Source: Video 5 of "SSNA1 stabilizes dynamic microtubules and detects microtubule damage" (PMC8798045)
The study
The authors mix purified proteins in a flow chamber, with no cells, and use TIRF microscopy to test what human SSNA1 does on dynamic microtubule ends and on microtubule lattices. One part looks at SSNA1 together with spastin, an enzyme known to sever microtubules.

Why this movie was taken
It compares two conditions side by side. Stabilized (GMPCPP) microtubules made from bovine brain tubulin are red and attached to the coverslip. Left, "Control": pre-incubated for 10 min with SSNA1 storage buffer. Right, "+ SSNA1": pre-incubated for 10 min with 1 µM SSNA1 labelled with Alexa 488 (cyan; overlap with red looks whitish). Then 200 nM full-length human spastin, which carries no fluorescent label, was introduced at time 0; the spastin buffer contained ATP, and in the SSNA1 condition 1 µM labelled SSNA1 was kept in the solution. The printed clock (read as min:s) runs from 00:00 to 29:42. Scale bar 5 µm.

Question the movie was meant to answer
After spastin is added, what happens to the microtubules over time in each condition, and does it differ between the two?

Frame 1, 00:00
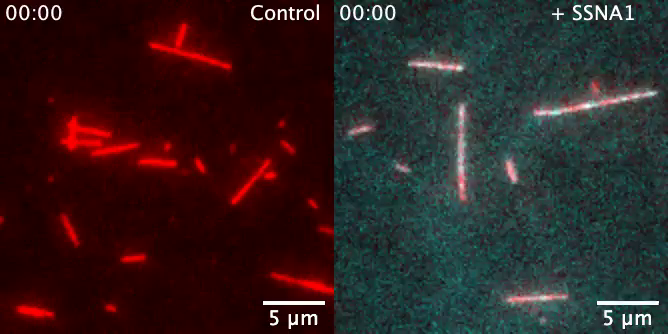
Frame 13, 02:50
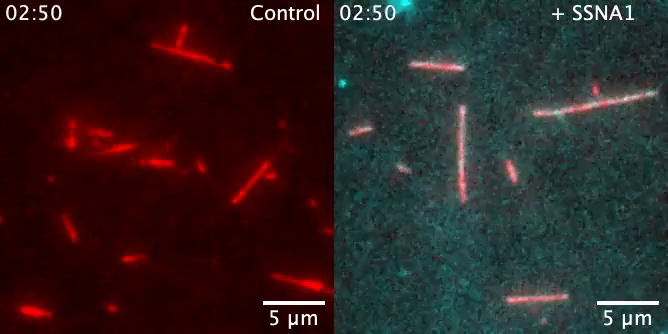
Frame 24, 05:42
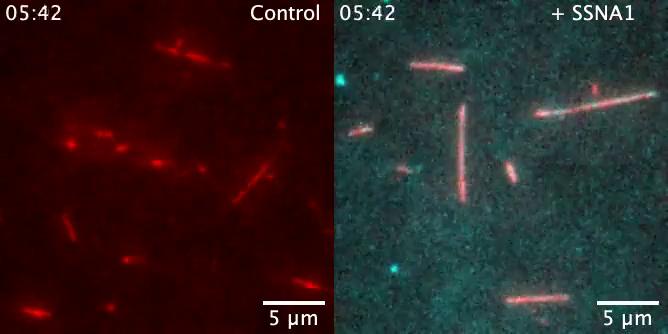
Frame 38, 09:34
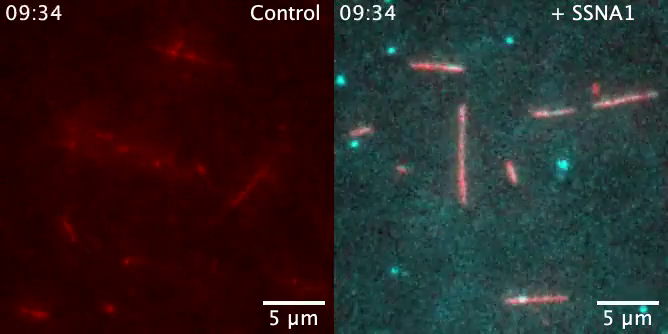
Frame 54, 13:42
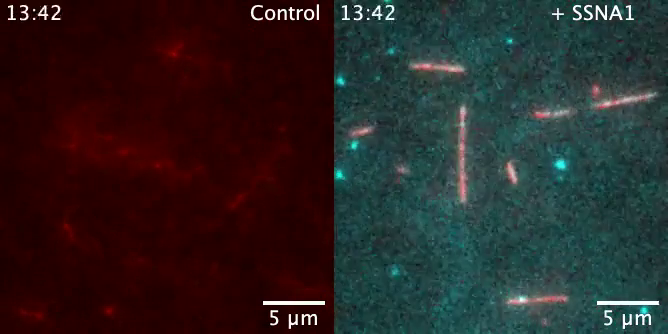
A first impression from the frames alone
Bright SSNA1 clumps appear only after spastin is introduced, although SSNA1 was already present for 10 min. Frames: at 00:00, after the 10 min pre-incubation, the field has essentially no bright compact SSNA1 clumps. They are obvious by 02:12 and accumulate through the movie, some staying put for many minutes. Established knowledge: SSNA1 self-associates and has been reported to interact with spastin. Inference: clumps may be SSNA1-spastin co-assemblies, or SSNA1 assemblies promoted by the spastin buffer. If spastin is in them, they could lower the active enzyme. Flow, ageing or fresh SSNA1 stock are ordinary alternatives.

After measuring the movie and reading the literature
SSNA1 clumps land on glass; cause untested
In one movie, 13 of 13 bright SSNA1 clumps followed after spastin was added reached most of their brightness within two frames, as if landing from the liquid, and similar clumps occur in a spastin-free movie, so whether spastin helps to make them is untested.

The tests that would decide the cause could not be run: no frame precedes the exchange, no movie has SSNA1 with spastin buffer but no spastin, and spastin is unlabelled here. What follows is about how the clumps arrive, in one field of one chamber.

The first reader is right that the field starts clean and fills with bright cyan clumps. None is seen at frames 2-8; the first settles at frame 9 (01:52), and about 14 off-lattice spots are detected at the end. The still images of the same field show them without comment.

Bright clumps land. Of 13 followed, 13 reached at least 79% (median 93%) of their peak within two frames; in raw traces 7 of 10 made the main jump between two consecutive frames and 3 took about two. Blurred bright bodies also pass at frames 10-15. Of 11 clumps followed long enough, 9 dimmed and 2 brightened. Not everything fits: the first clump brightened further before fading, and a faint spot rose slowly. Arrival is compatible with a constant rate, 7, 3 and 3 per third, though 13 events test this weakly. Landing shows the particles came from the liquid; it does not show what formed them.

Spastin is not needed in general. Video 2, with SSNA1 and tubulin but no spastin, has about 10 roundish SSNA1 objects at time zero, and 6 of 18 traced positions show a later large step; the other 12 do not, and many grow gradually with tubulin. Fig 4 video 1, SSNA1 alone, has one punctum from the start, and it grows. Video 3, also without spastin, shows no such clumps in its small crop. None is a matched control.

The evidence for spastin is the clean start: about four clumps would be expected after 10 min at the later rate, and zero has P = 0.013, if the exchange removed nothing and the field was not chosen clean. Fresh labelled SSNA1 entered together with spastin and ATP/Mg, so these causes are not separated.

SSNA1 self-assembly is known, one relative tends to aggregate when isolated, and spastin-SSNA1 binding is known from cells. I found no report of co-assemblies of the purified proteins. New here is only the arrival measurement.

Conclusion: a real observation with an ordinary best explanation, SSNA1 particles formed without help from spastin and landing on glass (about 0.7, inferred). A spastin-driven co-assembly remains possible at about 0.1.

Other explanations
1. Spastin (6His-MBP fusion, 200 nM) co-assembles with SSNA1 in the liquid and the products land: about 0.12. For: known binding partners, clean start (conditional P=0.013). Against: clumps exist without spastin in Video 2. Landing kinetics do not discriminate this from the best explanation. Untested: spastin is dark.
2. Spastin buffer (ATP, Mg, salt, glycerol), or mixing, promotes SSNA1 aggregation: about 0.10. Same evidence; untested.
3. Growth in place: below 0.03 for the bright clumps (13 of 13 fast arrivals), though faint spots (near frame 90) and partial brightening (frame 9 clump) do occur. Elsewhere it is real: Fig 4 video 1 punctum 45 to 116; many Video 2 clumps.
4. Severed microtubule or tubulin debris coated with SSNA1: below 0.05. Red rise is small (+4.7 against lattice 112-176) but significant, so a trace of tubulin is not excluded.
5. Display, splice or focus artefact: below 0.02; spots start at different frames while lattice and background change smoothly.

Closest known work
Nearest: PMC8798045 (source, opened). Its still images already show the clumps and it reports human SSNA1 fibrils. What is left as new is only the arrival measurement (13 of 13 fast) and the note that clumps also occur in its spastin-free Video 2.
PMC3282761 (opened, passages): trypanosome orthologue forms fibrils and isolated protein tends to aggregate, without spastin; different species and assay.
PMC12350680 (opened, passages): C. elegans SSNA-1 forms fibrils and bundles; no spastin mixing in the passages returned.
PMC4229207 (opened, passages): spastin M87 co-precipitates with NA14/SSNA1 in cells; binding, not clumps of purified proteins.
PMC11722292 (preprint of PMC12350680): search result only. No report of purified SSNA1-spastin co-assemblies found.

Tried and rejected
In-place growth: rejected for the 13 bright clumps, not for faint spots. Debris: unlikely, trace tubulin not excluded. Display or focus artefact: rejected. Video 6 as a colocalization test: no SSNA1 spots outside my microtubule mask, while GFP-spastin spots number 4 to 12; truncated spastin, SSNA1 not stated to be in solution, approximate mask, so it cannot test the clumps. Spot counts in Fig 4 video 1 were mostly noise at threshold 15; only the spot at (67,70) is used. Video 2 roundish counts include lattice foci late on, so densities were not compared. Two lattice-clump traces in a check ('MTbottom', 'MTvert') used wrong coordinates and were replaced in a check.

